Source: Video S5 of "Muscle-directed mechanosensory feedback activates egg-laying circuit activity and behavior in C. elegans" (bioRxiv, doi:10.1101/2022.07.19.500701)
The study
The authors inject buffer into the gonad of adult C. elegans hermaphrodites to mimic the pressure and stretch of egg accumulation, and record calcium in the neurons, muscles and neuroendocrine cells of the egg-laying circuit.

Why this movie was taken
It is the HSN example from a set filming different cells of the circuit. HSNs are serotonergic command motoneurons that drive egg laying. A wild-type reporter animal, immobilised in halocarbon oil on an agarose pad, expresses GCaMP5 (calcium sensor) and mCherry (reference) in the HSNs. The GCaMP5/mCherry ratio is overlaid in colour on brightfield: blue low calcium, red high. The red trace plots HSN calcium; the white bar marks the 3 s injection pulse; a white triangle is the authors' mark for any egg release. Single panel, 20x objective, recorded at 20 frames per second; playback speed and scale not given.

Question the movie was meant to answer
Does HSN calcium change around the injection, when relative to the pulse, and are any eggs released?

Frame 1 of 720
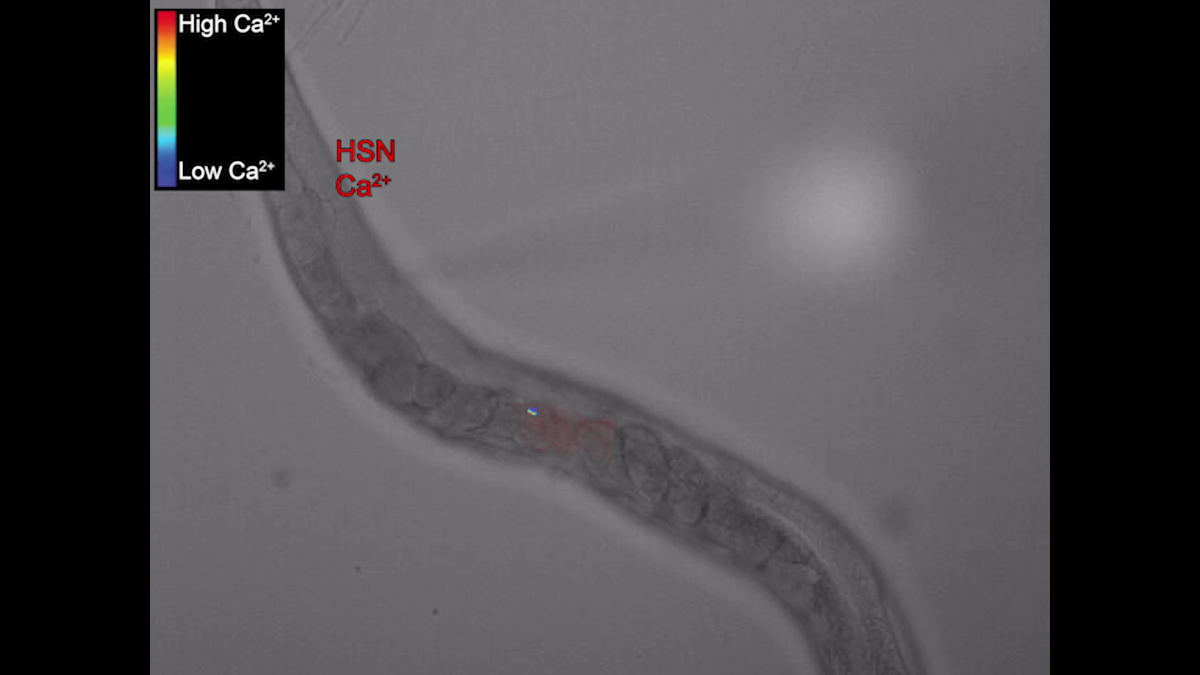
The egg-laying circuit of this adult hermaphrodite is loaded but apparently at rest. Rounded and oval embryos lie in the uterus on both sides of the mid-body, so there are eggs available to expel and already some stretch on the uterine wall. From other work, the paired HSN motoneurons sit near the vulva and synapse onto the vulval muscles and VC neurons. They release serotonin and neuropeptides that make the vulval muscles excitable, so that bursts of HSN calcium activity accompany the active egg-laying state. Egg accumulation normally promotes that state, partly through stretch-dependent feedback from the vulval muscles to HSN.

The injection will mimic that filling by raising pressure inside the gonad, testing whether stretch alone can recruit HSN. A faint, defocused wedge reaching toward the worm is probably the needle.

The one compact GCaMP5/mCherry signal at mid-body, probably part of an HSN, reads mostly at the low end of the scale, consistent with a quiet neuron. The diffuse haze beside it has no clear cell outline, and I would not read it as high HSN calcium; it may be weak or out-of-focus reporter signal. No pulse bar or egg-release mark is present, so this serves as a provisional baseline.

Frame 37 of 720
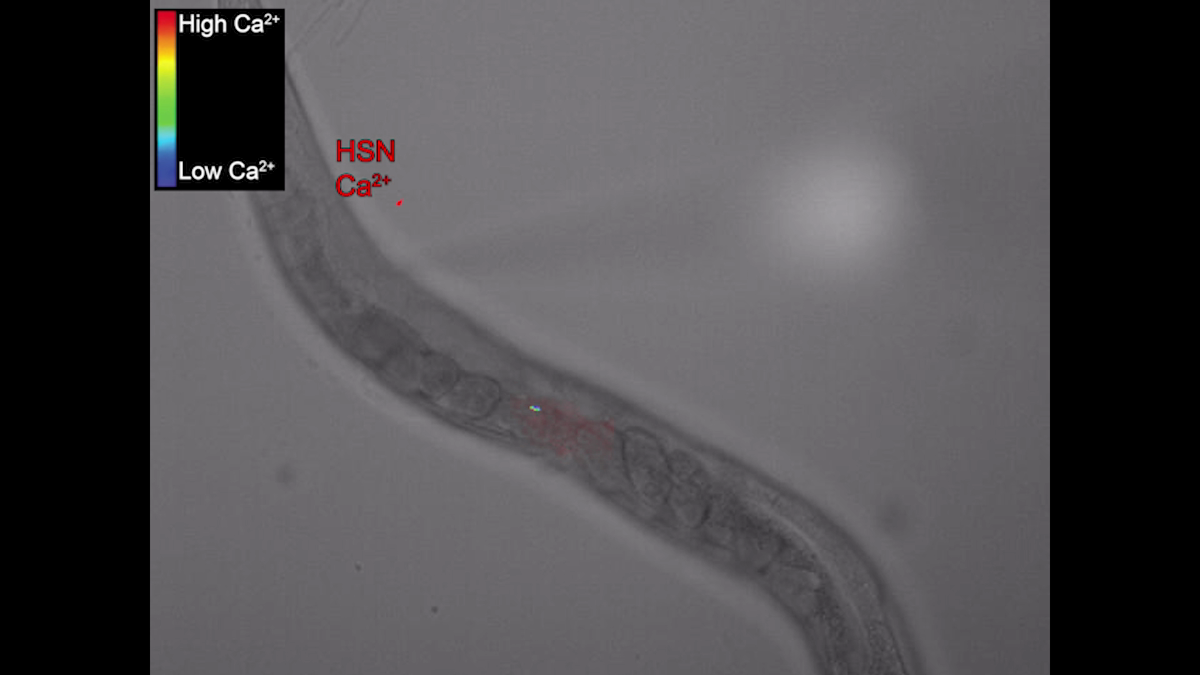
HSN remains quiet and the circuit is still unstimulated. The compact GCaMP5/mCherry signal stays near the low end of the scale. Its slight variation toward intermediate values covers only a few pixels and is too small to call a calcium transient. The HSN trace has only just begun and spans too little time to show a transient. With no injection bar yet, this is still pre-pulse baseline, so the embryos already in the uterus are not driving an obvious HSN burst at this moment.

The animal is held but not paralysed: the half of the body nearest the needle gradually changes its bend while mid-body barely moves. Body-wall muscle contraction probably does this, though needle contact could contribute. The embryos on that side shift with the body rather than travelling toward the vulva, and none is released. HSN therefore stays near baseline despite this modest bending, which is useful for judging any response to the injection itself.

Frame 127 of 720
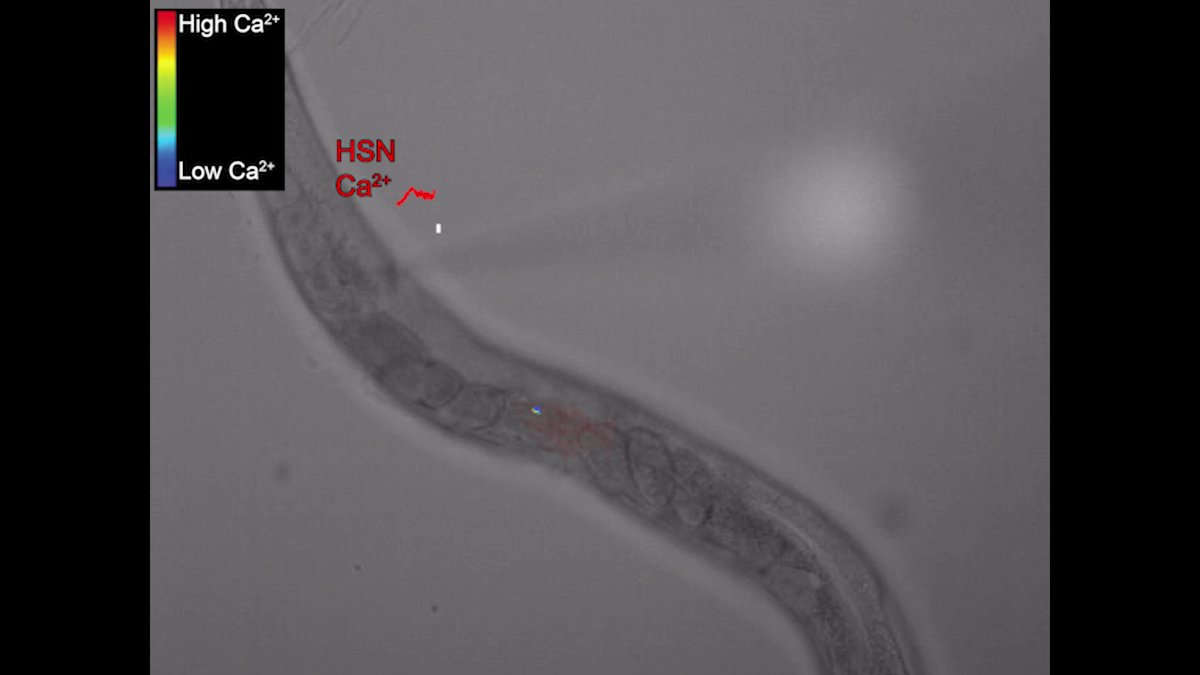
The injection has just begun, and HSN has not yet answered it. The pulse bar first appears at the end of this interval. At the same time, the body wall beside the needle indents and the tissue beneath turns dark and granular, probably as entering buffer displaces the gonad and gut, although needle pressure or a focus shift could contribute. Mid-body barely moves, so this local deformation does not yet show that stretch has reached the vulval muscles.

Before the pulse, the HSN trace climbs slowly, eases back and settles into a slightly elevated, noisy plateau. Buffer cannot have caused that rise. It could reflect weak spontaneous activity, needle contact or ratio drift from movement, and it qualifies my earlier "quiet" baseline. The compact HSN signal still reads mostly low, with no sharp burst.

The nearby embryos keep their order and shift only slightly with the body; none is released. Any later HSN response should be judged against this uneven baseline.

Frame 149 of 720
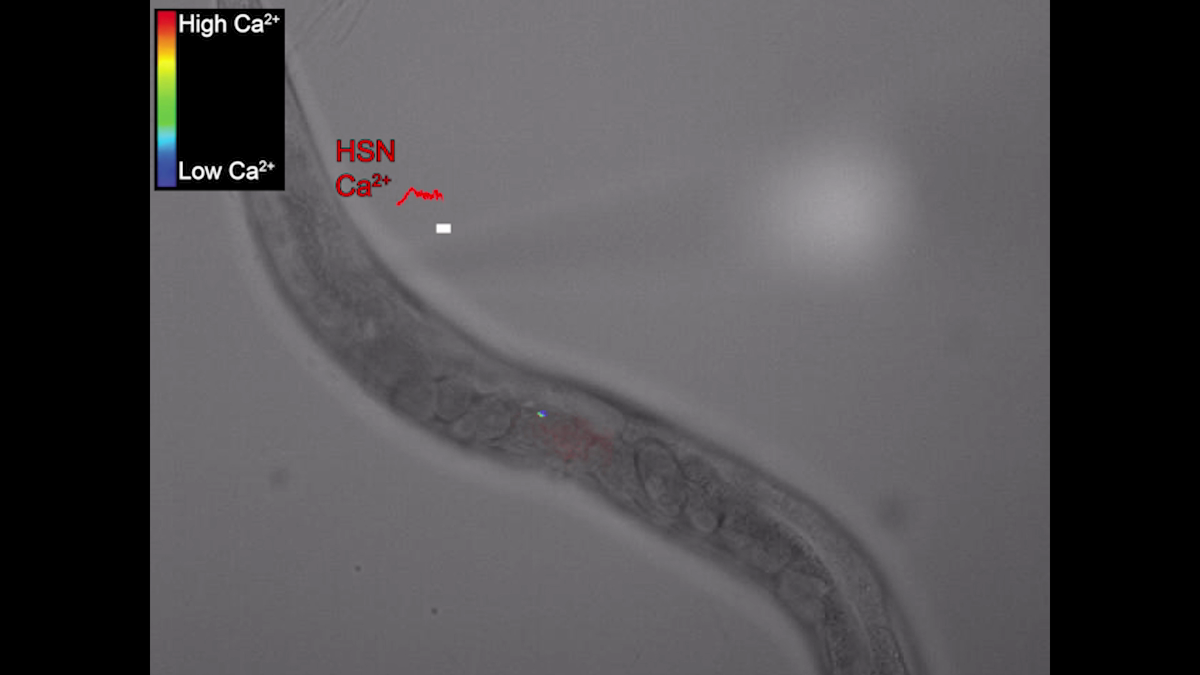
The injected buffer is now probably inflating the gonad and body cavity, but HSN still shows no calcium burst. As the pulse bar lengthens, the body near the needle fills out, and the dark granular material there spreads along the body toward the embryos while losing contrast. That spread, beginning within a fraction of a second of the bar, fits gonad or gut contents displaced by entering buffer, although focus may contribute.

The deformation now reaches mid-body. The embryos on the needle side advance toward HSN by about a fifth of an egg length, those beyond it are pushed a little farther away, and a pale, elongated area appears alongside HSN. Fluid displacing the uterus or gut could produce this, though body movement and tissue shifting through focus probably contribute.

HSN itself moves only slightly, its GCaMP5/mCherry signal stays mostly low, and its trace wavers within the pre-pulse range. HSN therefore does not respond instantly to the pressure rise. This leaves room for a delayed, indirect route, such as feedback from stretched vulval muscles, but does not demonstrate one. No egg is released.

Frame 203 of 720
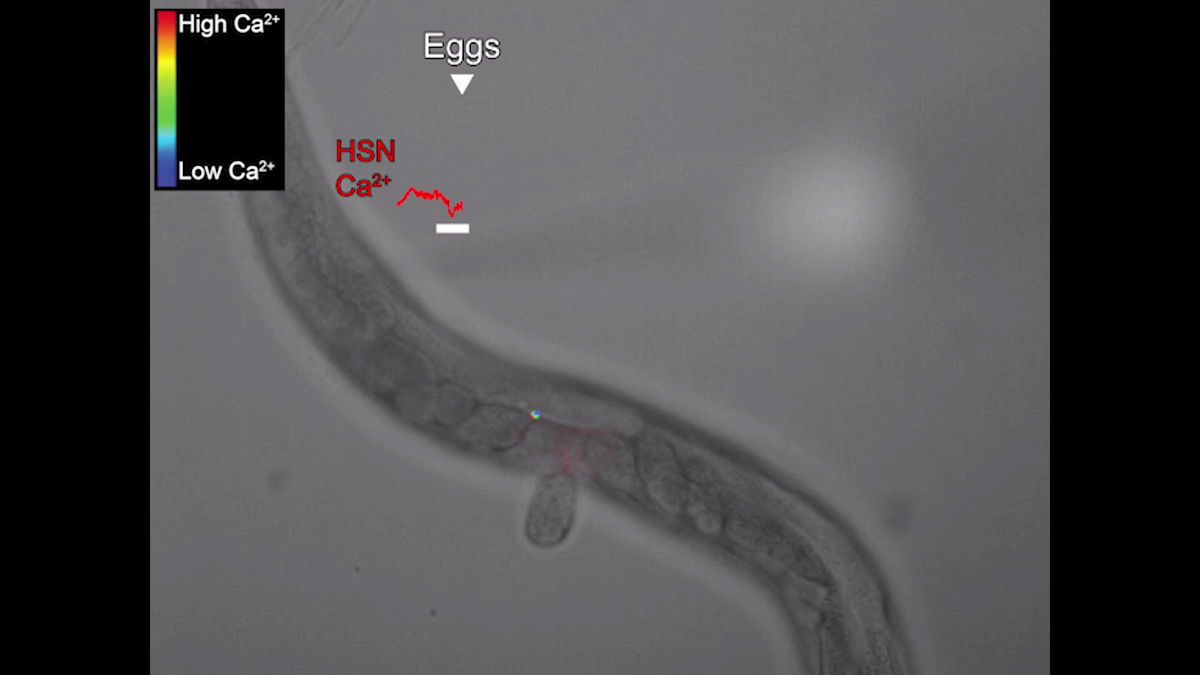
The egg-laying system has pushed out an embryo without a visible HSN burst beforehand. An intact egg now protrudes through the ventral mid-body opening, which identifies the vulva, and the egg mark appears. The vulva bulges and begins to part as the pulse bar finishes, and the egg shoots out about 0.6 s after the bar stops growing, so the vulva gave way only after the full pressure pulse.

HSN calcium, if anything, moves the other way: about two-thirds to four-fifths through the pulse the trace drops below its plateau, then partly rebounds before the egg appears. Tissue movement or defocus could produce that dip, so I would not call it inhibition.

Vulval muscles responding to stretch probably drove this release with help from pressure; neither is measured here. In other work the vulval muscles are among the first cells to respond to injection, and eggs leave within a fraction of a second of peak muscle calcium [PMC12633729].

The embryos on the needle side have moved a little closer to the vulva, while those beyond it have not, so the contents are displaced mainly away from the needle. The diffuse haze now narrows toward the vulva, so it may include HSN processes at their synaptic region.

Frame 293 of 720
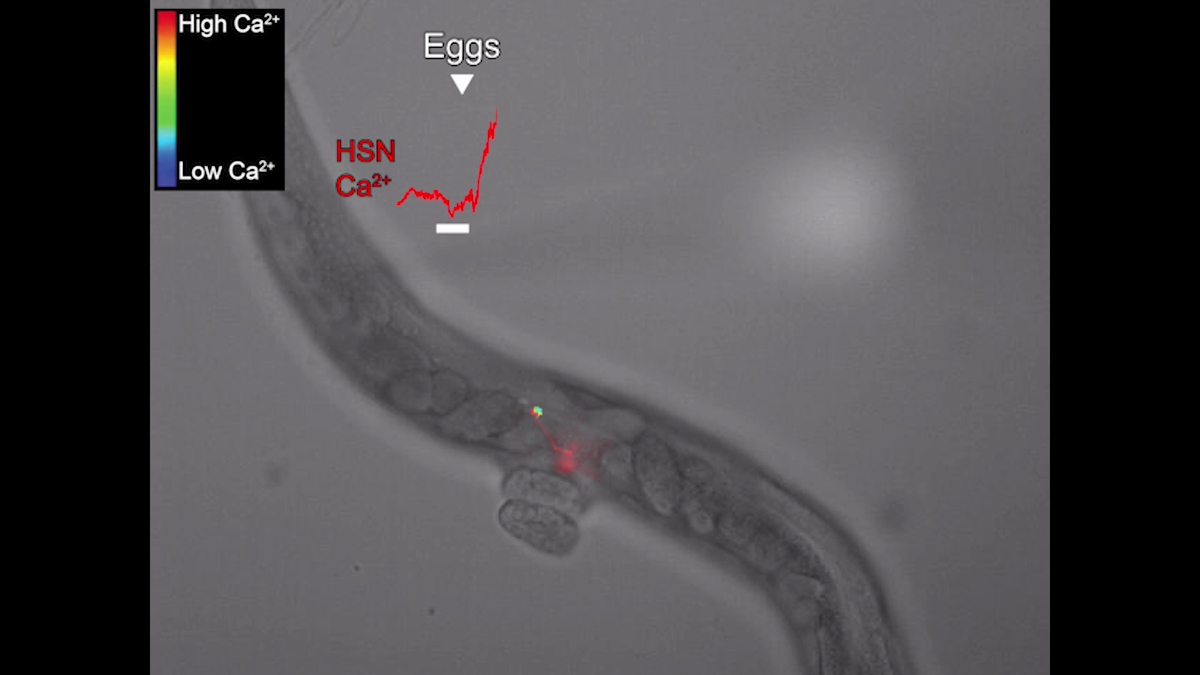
HSN now begins a strong calcium response, but only after the egg-laying muscles and uterus have already pushed eggs out. A second embryo follows the first through the vulva within about 0.3 s, while the trace is still no higher than before the pulse. Its trailing end then stays at the vulval lips for nearly 2 s. The trace dips briefly again, starts its steep climb about 2 s after the pulse ended, and is still rising. The second egg swings clear of the lips just as that climb gets under way. The compact HSN signal shifts from low to mixed, higher values in step.

A thin process now joins that signal, probably the cell body, to a brightening branched region at the vulva. This supports reading the earlier haze as HSN axon and synaptic branches, although sharper focus may add to their brightness.

This order argues against an HSN burst having triggered these releases. It differs from freely behaving animals, where 48 of 49 egg-laying events fell within an HSN transient [PMC5142809]. HSN was probably recruited later, by feedback from stretched or contracting vulval muscles, though delayed direct mechanical activation remains possible. The laid eggs stay beside the vulva and no third appears despite the rising calcium.

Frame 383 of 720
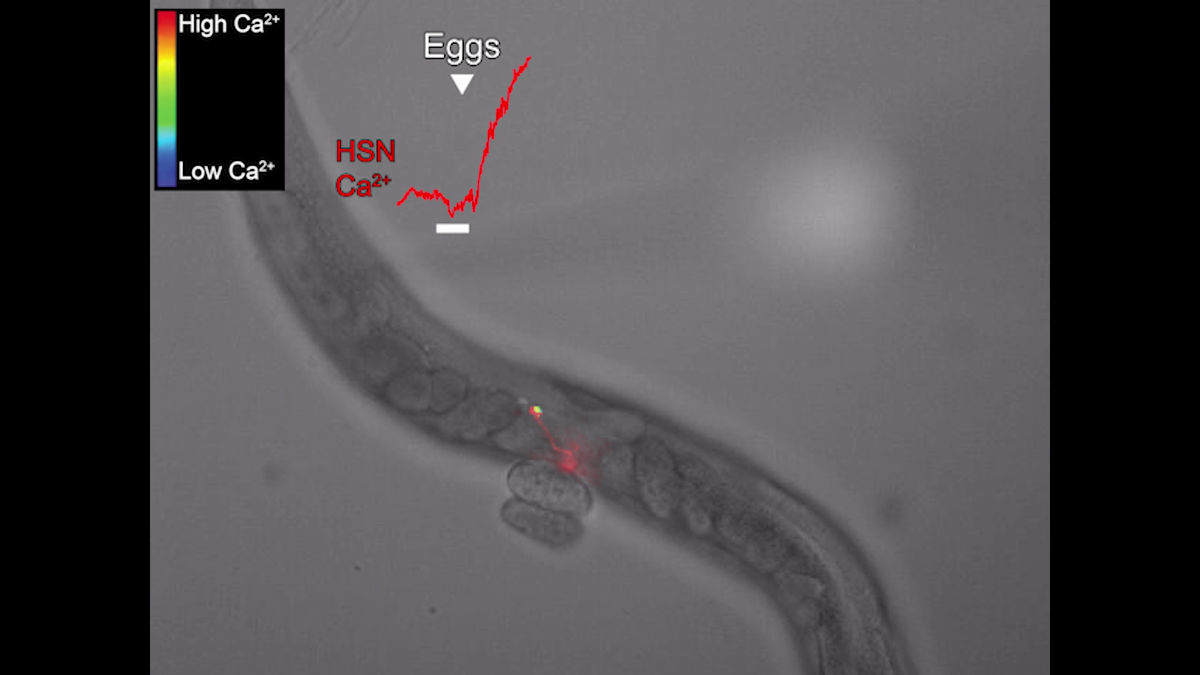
HSN stays strongly active well after the injection has ended, so its response is sustained rather than a brief jolt from the pressure step. Timed by the growth of the 3 s pulse bar, the trace began its climb about 2 s after the pulse and has now risen for roughly 6 s. The steepest phase is over, but small steps still carry calcium upward with no plateau yet. In the probable cell body, the GCaMP5/mCherry signal moves from mixed low values toward intermediate and high ones, and the body hardly moves, so motion is unlikely to explain the rise.

Calcium is probably accumulating as HSN keeps firing, driven by residual stretch or muscle feedback; slowing sensor kinetics could also flatten the slope. The vulval branches were already at the high end before the response, so they say little about synaptic calcium.

The two laid eggs settle flat against the outside of the vulva, the remaining embryos hold position and no third egg emerges. Rising HSN calcium is therefore not immediately sufficient for release here. That is not unusual, since in behaving animals only about 11% of HSN transients accompany an egg [PMC5142809]; pressure may also have eased, or the vulval muscles may not be contracting fully.

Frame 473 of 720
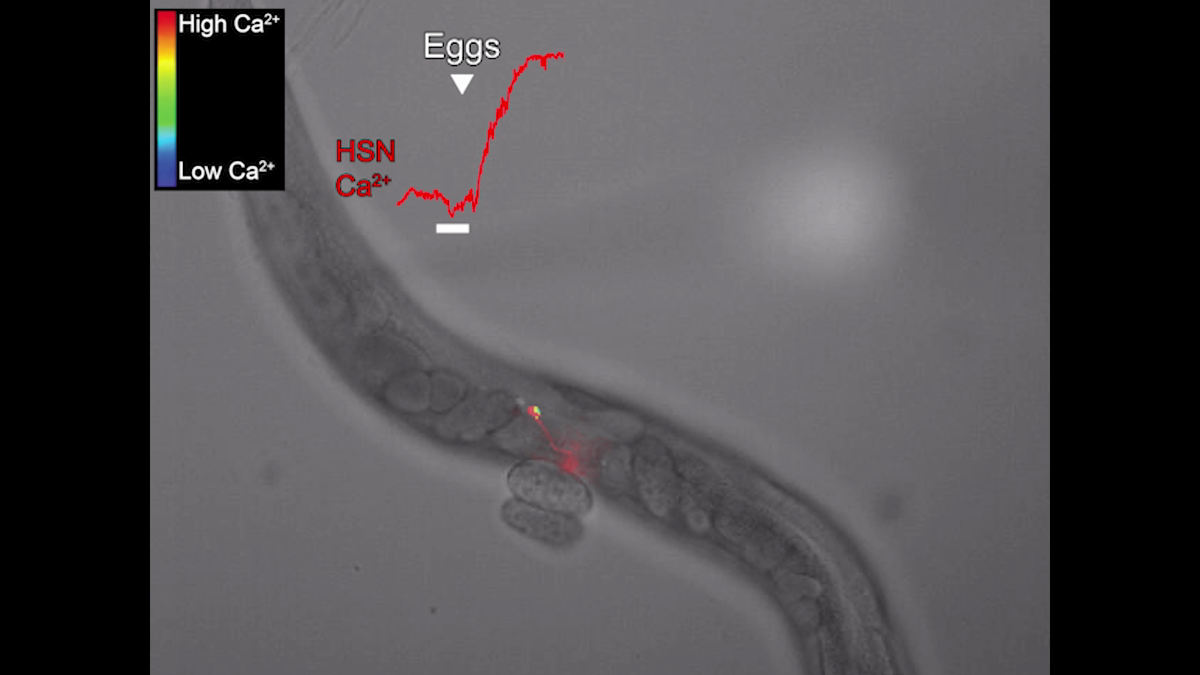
HSN has reached a calcium plateau and holds it, with no sign of recovery although the pulse ended about 12 s before. The trace flattens right after the last note and stays near its peak for roughly 4 s, broken only by one small, brief dip that recovers. In the probable cell body, GCaMP5/mCherry remains mixed, from intermediate to high, while the process and vulval branches keep a high ratio.

A sustained plateau suggests that calcium entry now balances removal, probably because HSN keeps firing, perhaps driven by lingering stretch or muscle feedback. Slow calcium clearance or sensor saturation could also flatten the trace, and this recording cannot resolve individual spikes. The nearly still body makes motion an unlikely cause.

The flanking embryos stay in place, the two laid eggs still rest against the vulva, and no third emerges. High HSN calcium therefore persists for seconds here without further release, probably because effective vulval muscle contraction or enough pressure is lacking.

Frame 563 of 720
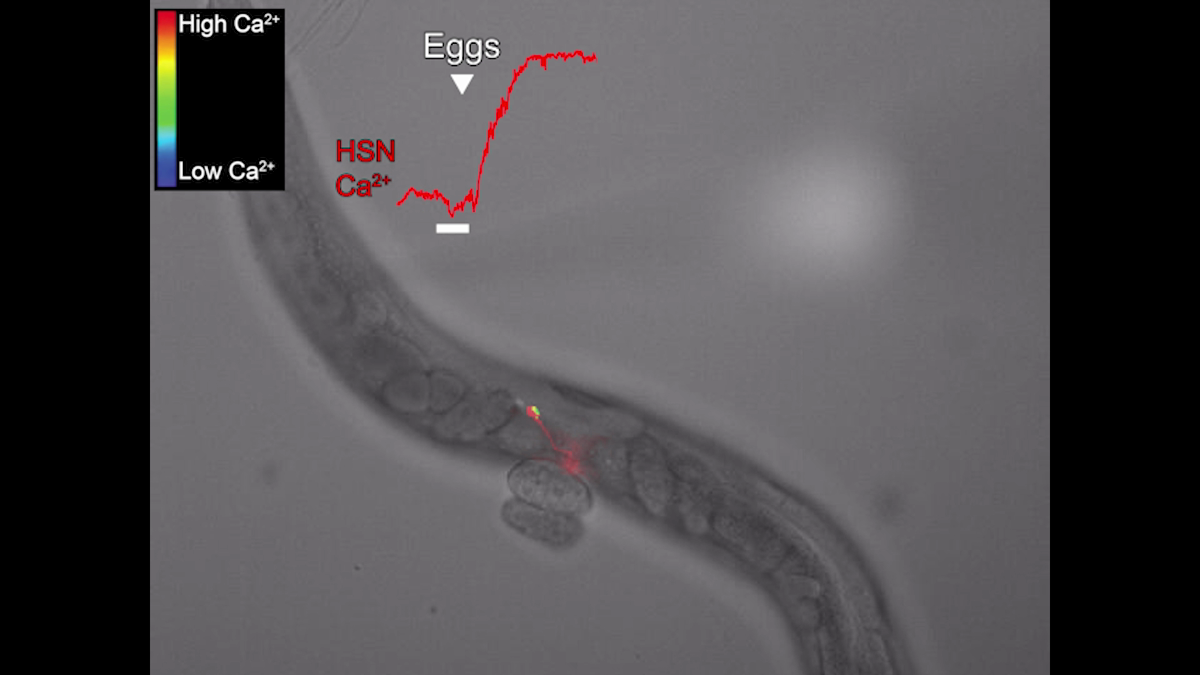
HSN holds its high-calcium state for about another 4 s, so the plateau has now lasted roughly 8 s and the neuron remains elevated more than 16 s after the pulse ended. The trace shows only small ripples, including a slight late dip that largely recovers, and no sustained decline. The probable cell body keeps the same mix of intermediate and high GCaMP5/mCherry values, so HSN shows neither recovery nor a second surge. The vulval branches keep a high ratio but look about a fifth dimmer, which could reflect bleaching, focus or a local fall in calcium.

The longer this lasts, the less it looks like calcium left over from one brief depolarisation: in behaving animals HSN transients last only about 4 s at half-maximum [PMC5142809]. Continued calcium entry is more likely, perhaps from repeated firing sustained by residual stretch or muscle feedback, although slow clearance or sensor saturation still cannot be excluded.

The embryos on the side of the vulva away from the needle shift and change outline slightly, probably through small body movements or focus, but none enters the vulva. The two laid eggs stay put, so prolonged HSN activity still brings no further release.

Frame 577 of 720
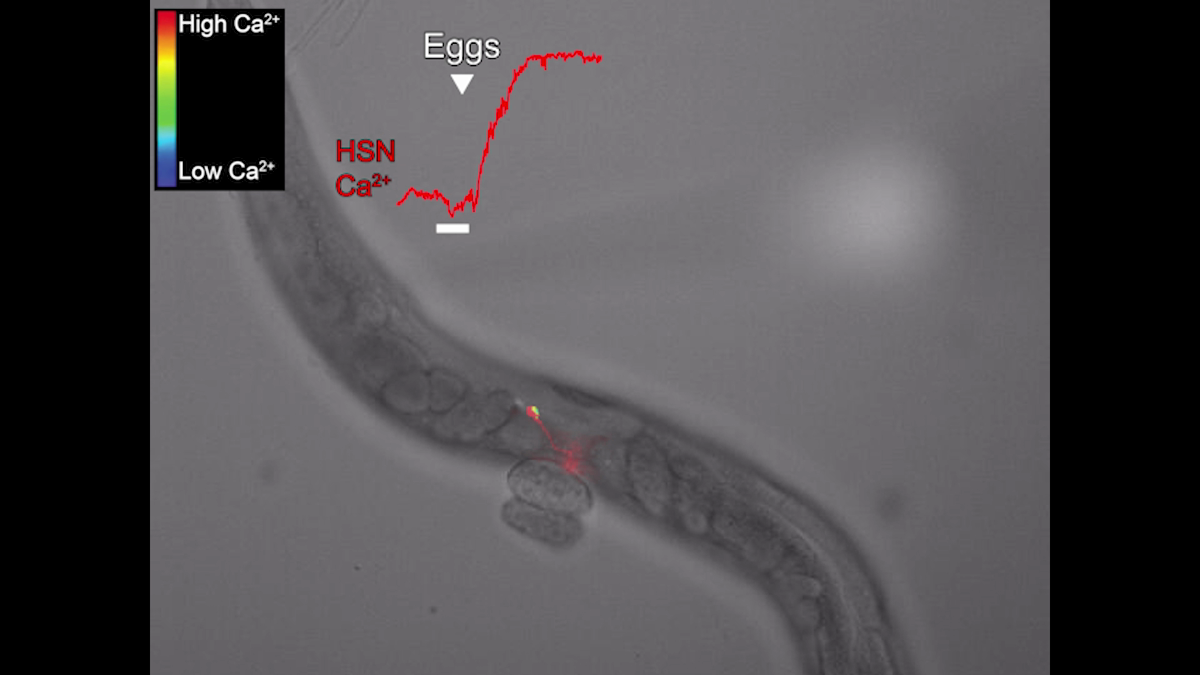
HSN calcium did not visibly change over this roughly half-second interval: the trace stays on its plateau about 17 s after the pulse ended, with only noise-sized ripples. The probable cell body keeps its mix of intermediate and high GCaMP5/mCherry values, while the process and vulval branches keep a high ratio. The late dip noted before has therefore not become the start of a decline, and whatever sustains calcium, probably continued firing, is still operating or calcium is clearing very slowly.

Outside the animal, the defocused bright spot that accompanies the needle's faint shadow begins to move away from the worm, probably the start of needle withdrawal. The embryos in the uterus hold their positions, the two laid eggs stay against the vulva, and no third egg emerges. So short an interval adds little, but it again shows high HSN calcium persisting without immediate egg release.

